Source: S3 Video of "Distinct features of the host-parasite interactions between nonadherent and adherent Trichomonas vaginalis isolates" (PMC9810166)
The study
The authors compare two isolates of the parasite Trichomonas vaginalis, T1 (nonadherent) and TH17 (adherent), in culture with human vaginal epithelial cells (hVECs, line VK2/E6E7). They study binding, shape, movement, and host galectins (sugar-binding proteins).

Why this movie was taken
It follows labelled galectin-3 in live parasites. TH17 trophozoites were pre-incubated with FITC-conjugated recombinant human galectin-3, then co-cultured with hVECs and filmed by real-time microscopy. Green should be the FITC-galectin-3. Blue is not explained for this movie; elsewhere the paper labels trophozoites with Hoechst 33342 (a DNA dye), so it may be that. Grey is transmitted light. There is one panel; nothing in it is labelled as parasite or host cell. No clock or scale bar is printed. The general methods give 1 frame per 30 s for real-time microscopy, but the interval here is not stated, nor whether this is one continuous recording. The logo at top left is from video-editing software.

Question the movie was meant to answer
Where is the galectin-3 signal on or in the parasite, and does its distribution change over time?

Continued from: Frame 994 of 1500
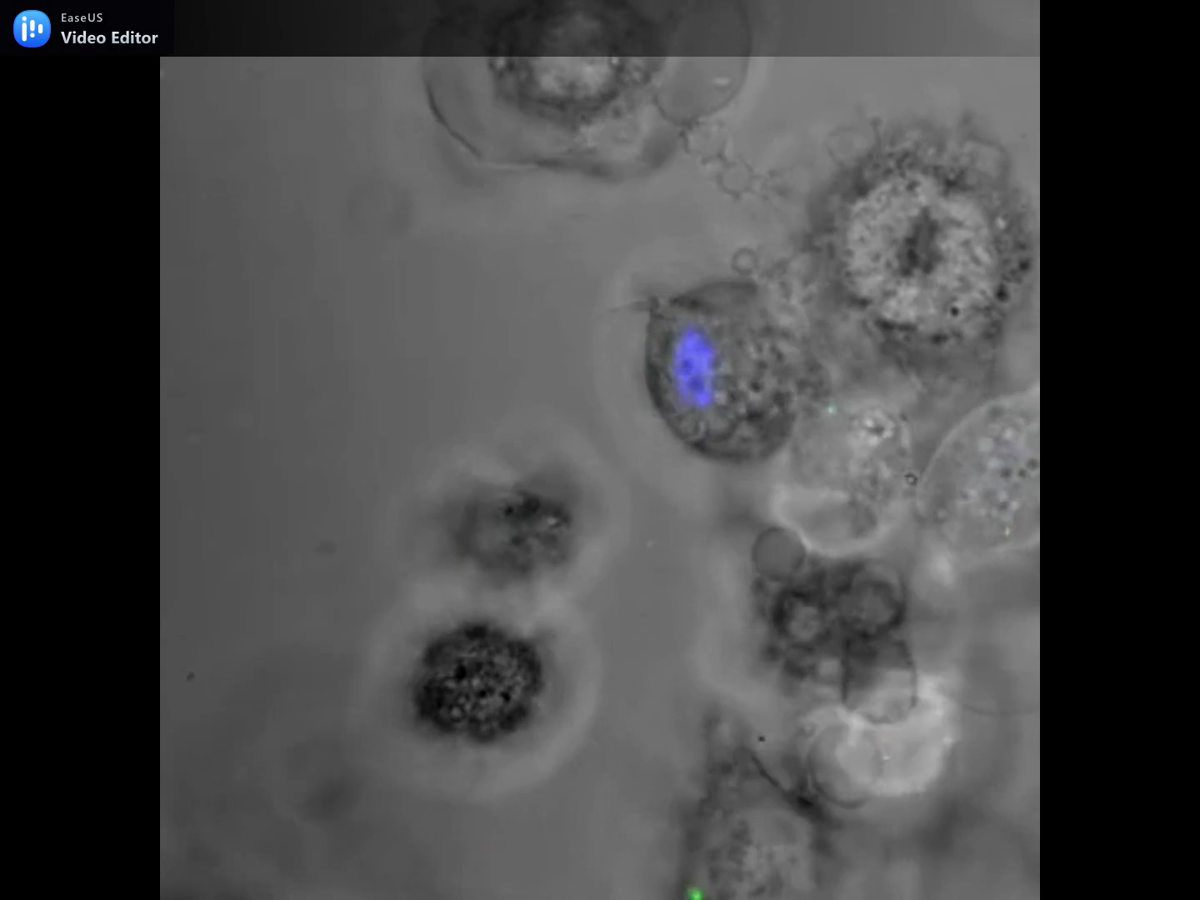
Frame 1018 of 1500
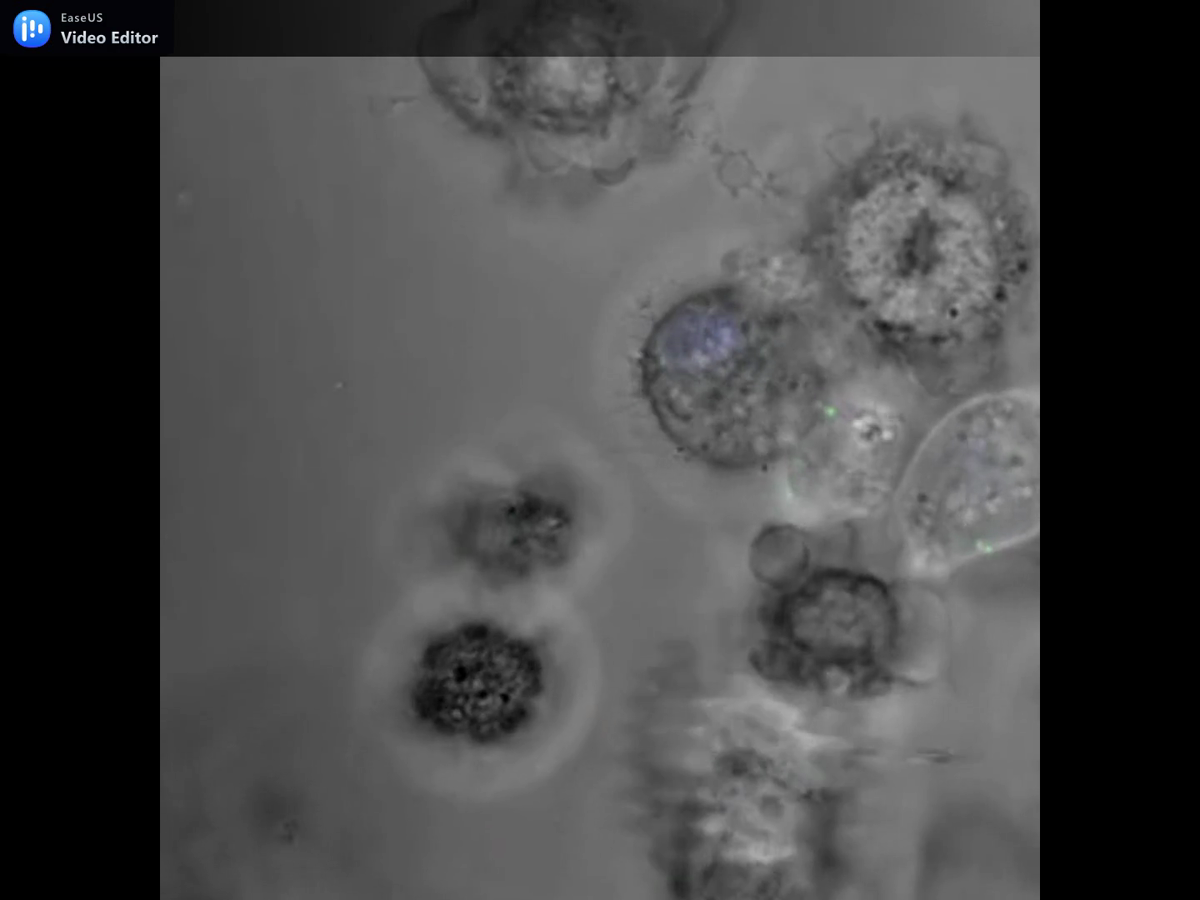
The first trophozoite turns its nuclear end while its body rounds. Its nucleus swings from the free margin toward the epithelial cell as it fades from a compact bar to a faint oval; neighbouring cells stay equally sharp, so rotation of the parasite explains the change. Fine projections now bristle along much of its free edge. They are too widely spread to be flagella alone, so some may be filopodia or retraction fibres. No galectin-3 is visible inside it.

The pale body's old galectin-3 spot stays fixed, and a second appears at its border with that parasite, then dims. The large vacuolated cell, now with a faint nucleus and probably preloaded, narrows toward the pale body as its galectin-3 shifts from an interior punctum to two at its margin, which could be surface lectin or peripheral vesicles.

The blebbed cell draws its lobes into one dark-rimmed mass, then inflates a clear bleb on its flank, so membrane still detaches and retracts. The newest parasite, back below it, jerks faster than the scan, evidence of active motility. It shows no clear lectin of its own; a galectin-3 focus at the edge of view lies beneath it and does not follow the jerks.

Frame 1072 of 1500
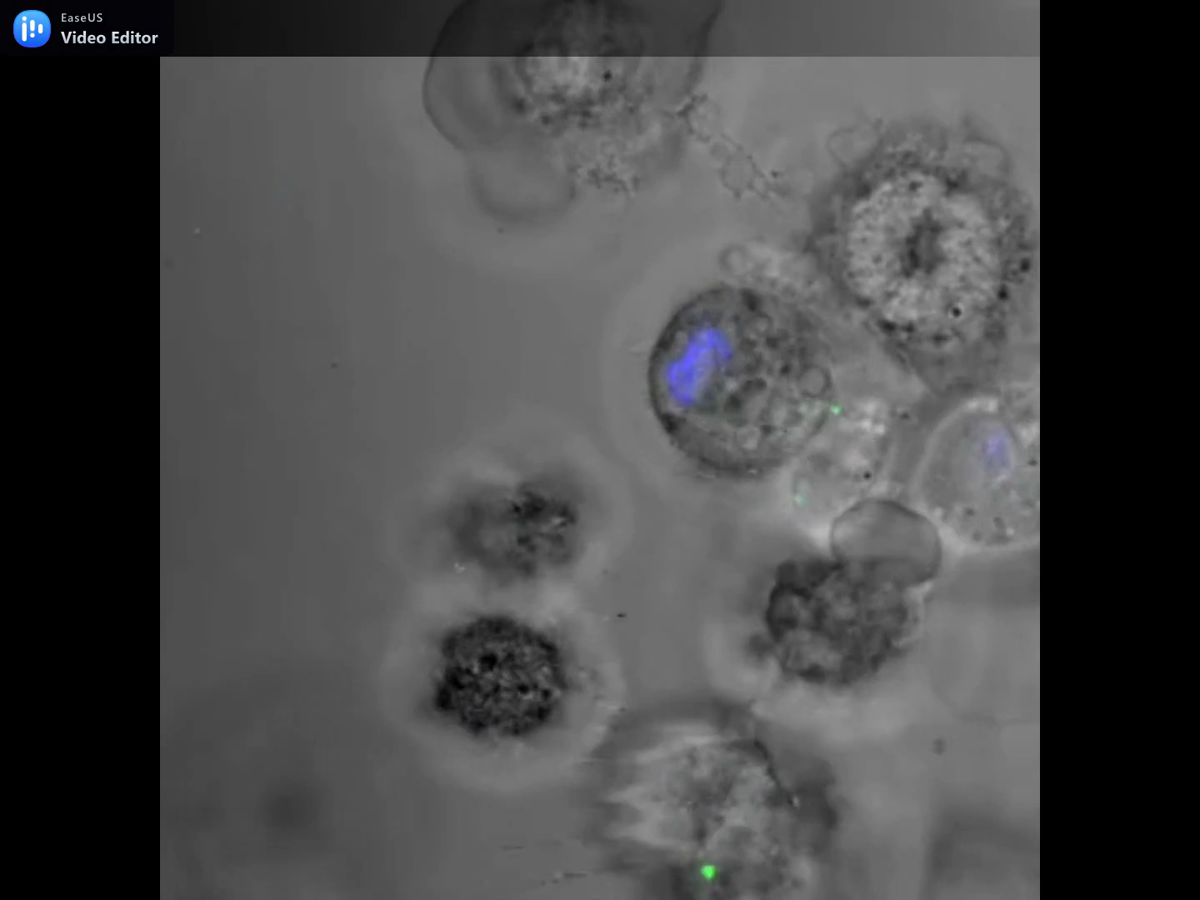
The newest parasite stays below the blebbed cell and keeps working its flagella. It slows from jerking but keeps a comb-like fringe on one flank, and its faint nuclear label returns, which ties it to the parasite that docked earlier. A compact galectin-3 focus rises slowly and smoothly into view beneath it while the parasite jerks, so this focus probably belongs to an underlying cell or a loose clump rather than to the parasite's cargo; entry into the field, not new clustering, explains its brightening.

The first trophozoite stays rounded and anchored in place while its bristles thin out to a smoother margin and vacuole-like bodies sharpen. Its nuclear label fades and returns while neighbouring cells stay sharp, so it is still turning, yet almost no galectin-3 reappears inside. That makes a hidden pool less likely and leaves bleaching or true loss. Both spots on the pale body hold position, the second only faintly.

The vacuolated cell rounds and shows nuclear label as its marginal galectin-3 disappears. The blebbed cell swaps flank blebs for one facing the pale body, while the uppermost cell balloons quickly, then partly collapses, suggesting membrane retraction or rupture.

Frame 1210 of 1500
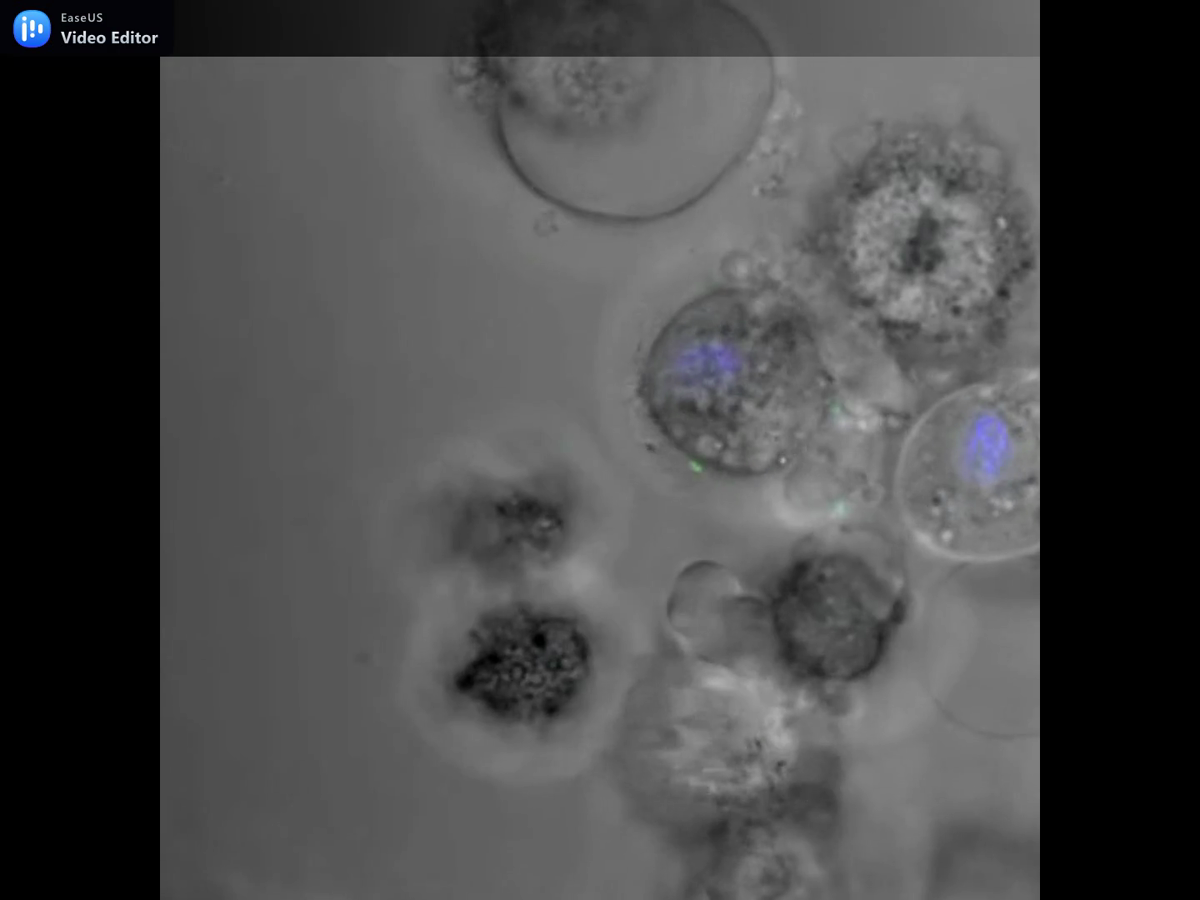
The newest, fringed parasite below the blebbed cell stays motile. It climbs until it is wedged between that cell and the lower dark cell as a round, ruffled body with faint nuclear label and scattered galectin-3 puncta, then drops back beneath the blebbed cell with its fringe beating again. The puncta lie inside the body and do not gather at either contact. A second cell underneath, previously overlapped, is probably the source of the clear lobes seen there.

The compact galectin-3 focus beneath the parasite vanishes as a similar clump appears beside the blebbed cell and moves off, so it may have been a loose aggregate. Other bright clumps appear one at a time in the medium and at opposite edges of the first trophozoite, also as if drifting. The first trophozoite's nucleus reorients and fades, with almost no interior galectin-3, whereas its border spot with the pale body persists, dimmer.

The blebbed cell retracts its blebs into a compact mass, then inflates new ones elsewhere. The uppermost cell balloons again after each collapse, which argues against the rupture I suggested and favours cycles of membrane detachment and retraction.

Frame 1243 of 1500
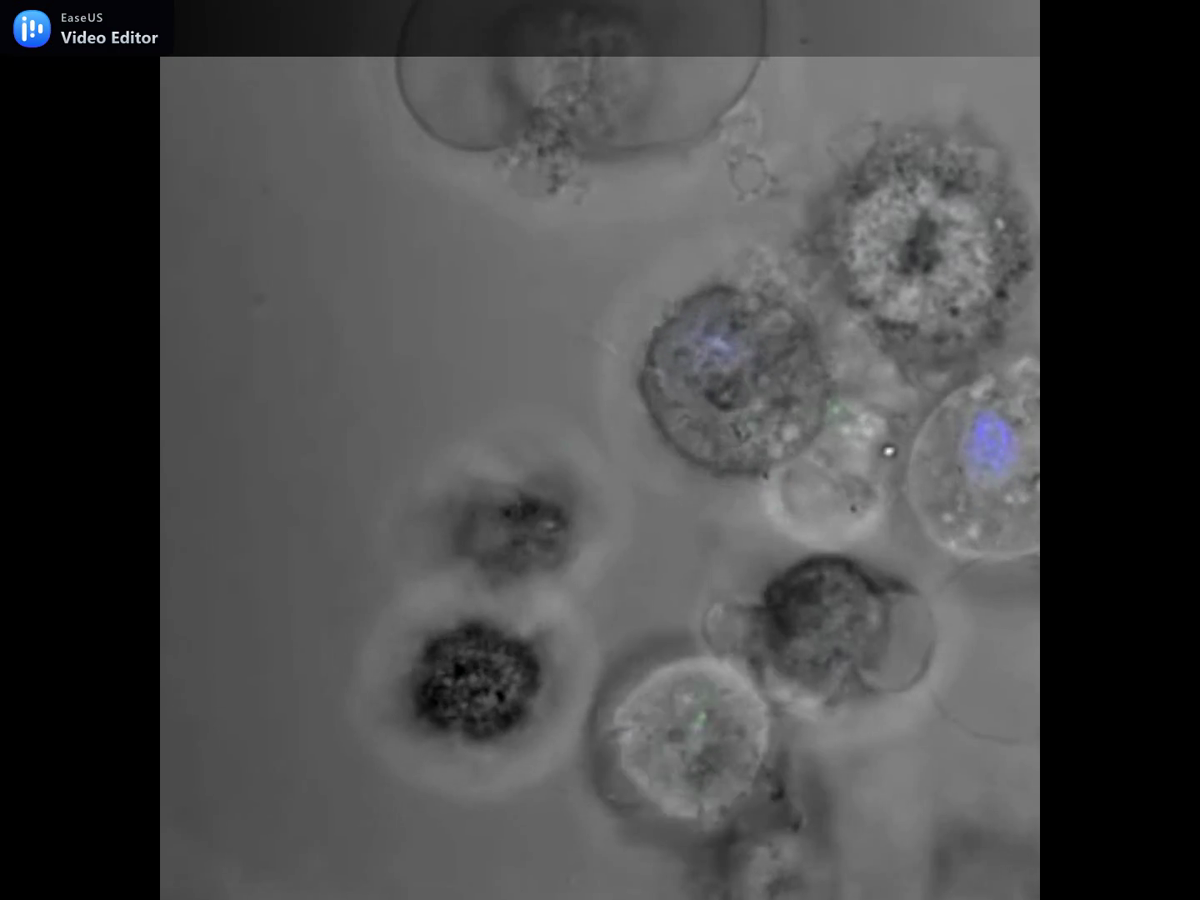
The newest, fringed parasite below the blebbed cell probes the lower dark cell with its anterior end. Its comb-like fringe sharpens, then its body twice tapers toward that cell, with nuclear label just behind the tip and fine filaments reaching the cell, as expected of an anterior end bearing flagella. As the filaments first appear, the dark cell shifts away and turns, then looks rounder, so beating flagella may have pushed it or stirred the medium. After each taper the parasite rounds up and loses its visible nuclear label. Its sparse galectin-3 puncta give way to a small central focus, away from that contact, consistent with vesicular cargo or a patch on the upper surface.

At the first trophozoite, the loose galectin-3 clump changes position along the edge, then is gone as a similar clump appears in the medium, supporting drift. The border spot persists faintly.

The blebbed cell shrinks one bleb while inflating another on its opposite flank, and the uppermost cell's single balloon is replaced by two lobes, continuing the bleb cycles.

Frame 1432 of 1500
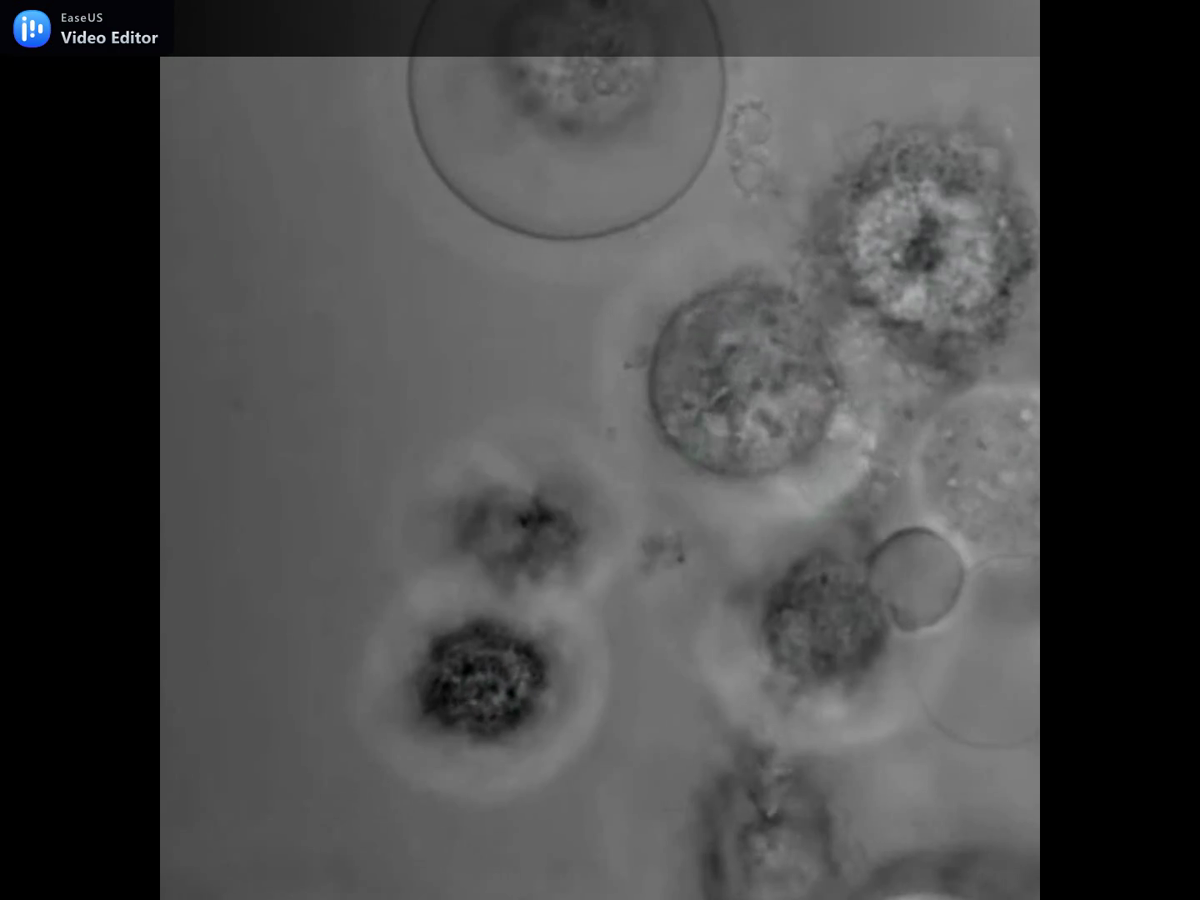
The fringed parasite leaves the blebbed cell for good within this interval. It moves quickly down and out of view, leaving its unlabelled neighbour behind, although a similar fringed cell flashes past that neighbour's far side soon after. Just before it goes, its nuclear label brightens sharply and a few faint galectin-3 puncta show in its body, with a spot just outside its margin that could be surface-bound, shed or drifting lectin.

The first trophozoite stays round and in place, but its nuclear label fades out. Late on, faint galectin-3 puncta reappear in its lower half and at the margin there (about 1408–1429), near a bright clump free in the medium, so they could be a residual pool turned into view or newly stuck aggregate. Its long-fixed border spot dims to almost nothing as the pale body beside it shrinks and blurs. Focus, bleaching and loss of the attachment site all fit; bright nuclei elsewhere in this interval make general failure of the nuclear label unlikely.

The blebbed cell keeps cycling without a visible parasite against it: clear blebs swell around its flank, draw in to a granular mass, then a new smooth sphere forms. This suggests its cortex still contracts. The uppermost cell's lobes give way to one balloon that largely persists around a compact granular core, suggesting swelling now outpaces retraction.

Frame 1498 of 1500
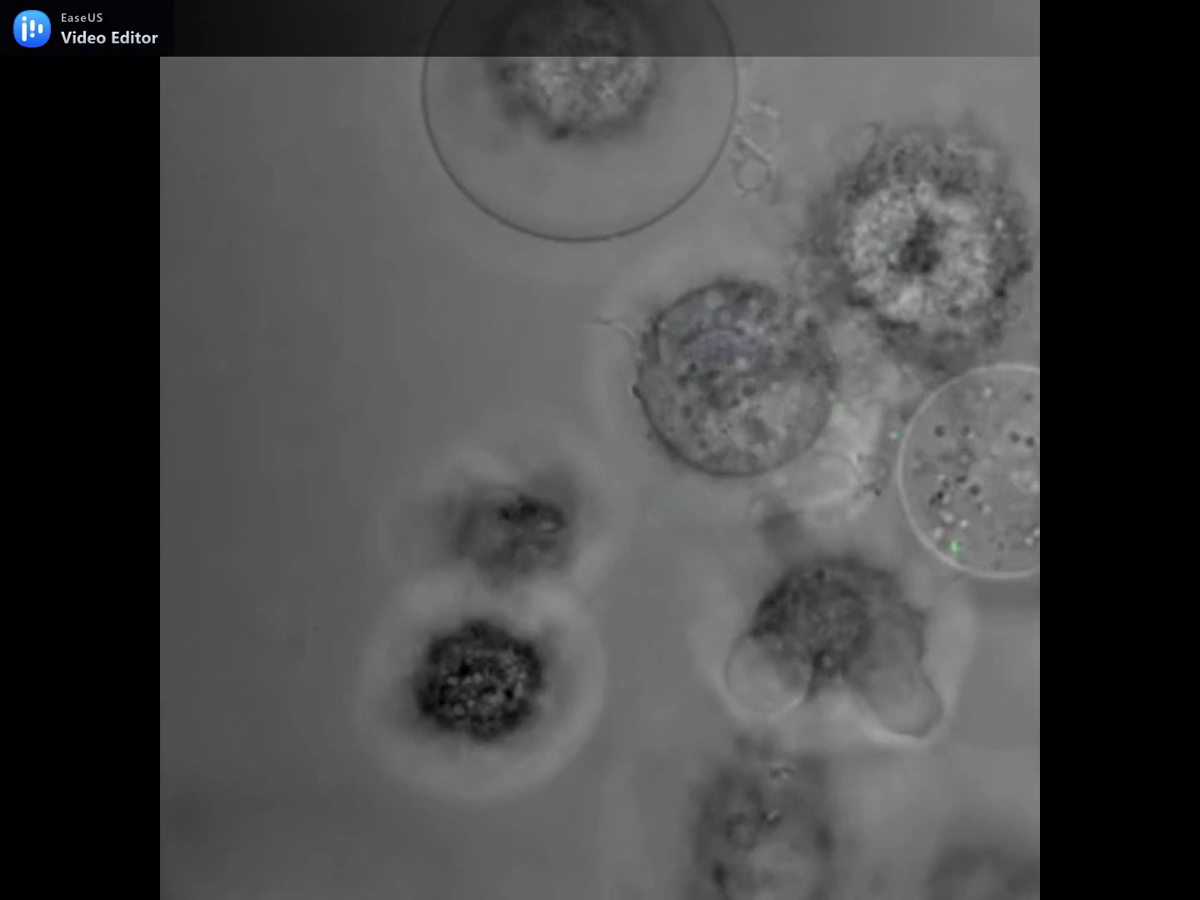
The first trophozoite remains a rounded, anchored cell, and its faint nuclear label returns soon after the interval begins. A curled filament, probably a flagellum, appears more than once at its nuclear end. The weak galectin-3 spot also reappears at its border with the pale body, so focus explains the earlier fading better than loss of the attachment site. The puncta that had just reappeared inside it are gone again, leaving almost no interior galectin-3.

The vacuolated, probably preloaded cell sharpens into a granule-filled sphere. Only at the end does it show a bright galectin-3 focus inside its edge, with a smaller spot just outside. This could be vesicular cargo or a surface aggregate; another clump drifting in the medium makes recent local clustering uncertain.

The blebbed cell quickly swells lobes on opposite flanks. The larger shrinks late as granular material extends along its base, consistent with cortex rebuilding and contracting. The uppermost cell's balloon persists without clear growth, so stalled retraction fits better than the continued swelling I suggested.

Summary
*T. vaginalis* trophozoites use flagella and a deformable, probably actin-driven body to move, spread and grip other cells. Galectin-3, a host lectin that cross-links glycans, could help by bridging surfaces. No clock is shown, so times are frame numbers.

At frame 1, the first probable trophozoite was broad, with clustered galectin-3. By 247 it had moved against an epithelial cell, its lectin mostly opposite the nucleus, and it then rocked in place until about 590. Clusters kept regrouping until about 817, including a group beside the nucleus at 652. Interior signal had largely vanished by 994, apart from faint puncta near 1411.

A second parasite cupped a blebbed cell at 343, crawled around it by 538 and detached by about 805. A third swam in at 166–199 and extended away from the blebbed cell at 652. A newer one docked by 817, slid off, returned by 994 and left by 1375. None visibly engulfed it.

The nearest epithelial cell rounded early. The blebbed cell cycled its blebs throughout, and the uppermost cell, without visible parasite contact, ended inside one large balloon.

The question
The movie answers this partly. Galectin-3 appears as discrete foci and puncta within the parasite outline, not as a continuous surface coat (frames 1, 343, 652). Its visible distribution changes: large foci at 1, grouped bodies at 64, mostly opposite the nucleus at 247–361, and beside the nucleus at 652. Almost none remains inside the first parasite at 1018 and 1498.

Grouping near vacuole-like bodies suggests endocytic cargo, but one optical view cannot separate vesicles from surface clusters. From about frame 200, stationary cells stay equally sharp while the parasite's nucleus and lectin flash in and out, so its own turning, rather than refocusing, explains many short-term differences. The late loss probably includes bleaching, because an external spot also dims while drifting clumps newly in view are still bright (1186); release and degradation remain possible. No persistent cluster marks host contacts, and transfer is not shown.

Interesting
1. A galectin-3 spot appears at the first parasite's margin at about 229 and then drifts only slightly while the parasite rocks; margin retraction leaves it outside by 994, and it is faint at 1498. It could be lectin deposited on the substrate or neighbouring material, perhaps where the parasite is anchored: the paper's S6 video shows TH17 held by its axostyle. I am fairly confident it is external, but not of its source. Membrane and glycan dyes with z-stacks, then washing with lactose, would test this.

2. The uppermost cell balloons and retracts repeatedly, then holds one balloon around a granular core (1498). Its membrane may detach from a failing cortex. The ballooning is clear, the cause uncertain. Live actin and membrane reporters, a viability dye and parasite-free, conditioned-medium and low-light controls would help.

3. Parasites grip and release the blebbed cell repeatedly (343, 538, 805, 994, 1375) without stable galectin-3 clusters at the contact. Adhesion may rely on other adhesins or on lectin too sparse to see; confidence is moderate. Contact lifetimes could be compared with and without galectin-3, lactose or actin inhibitors, using three-dimensional imaging.

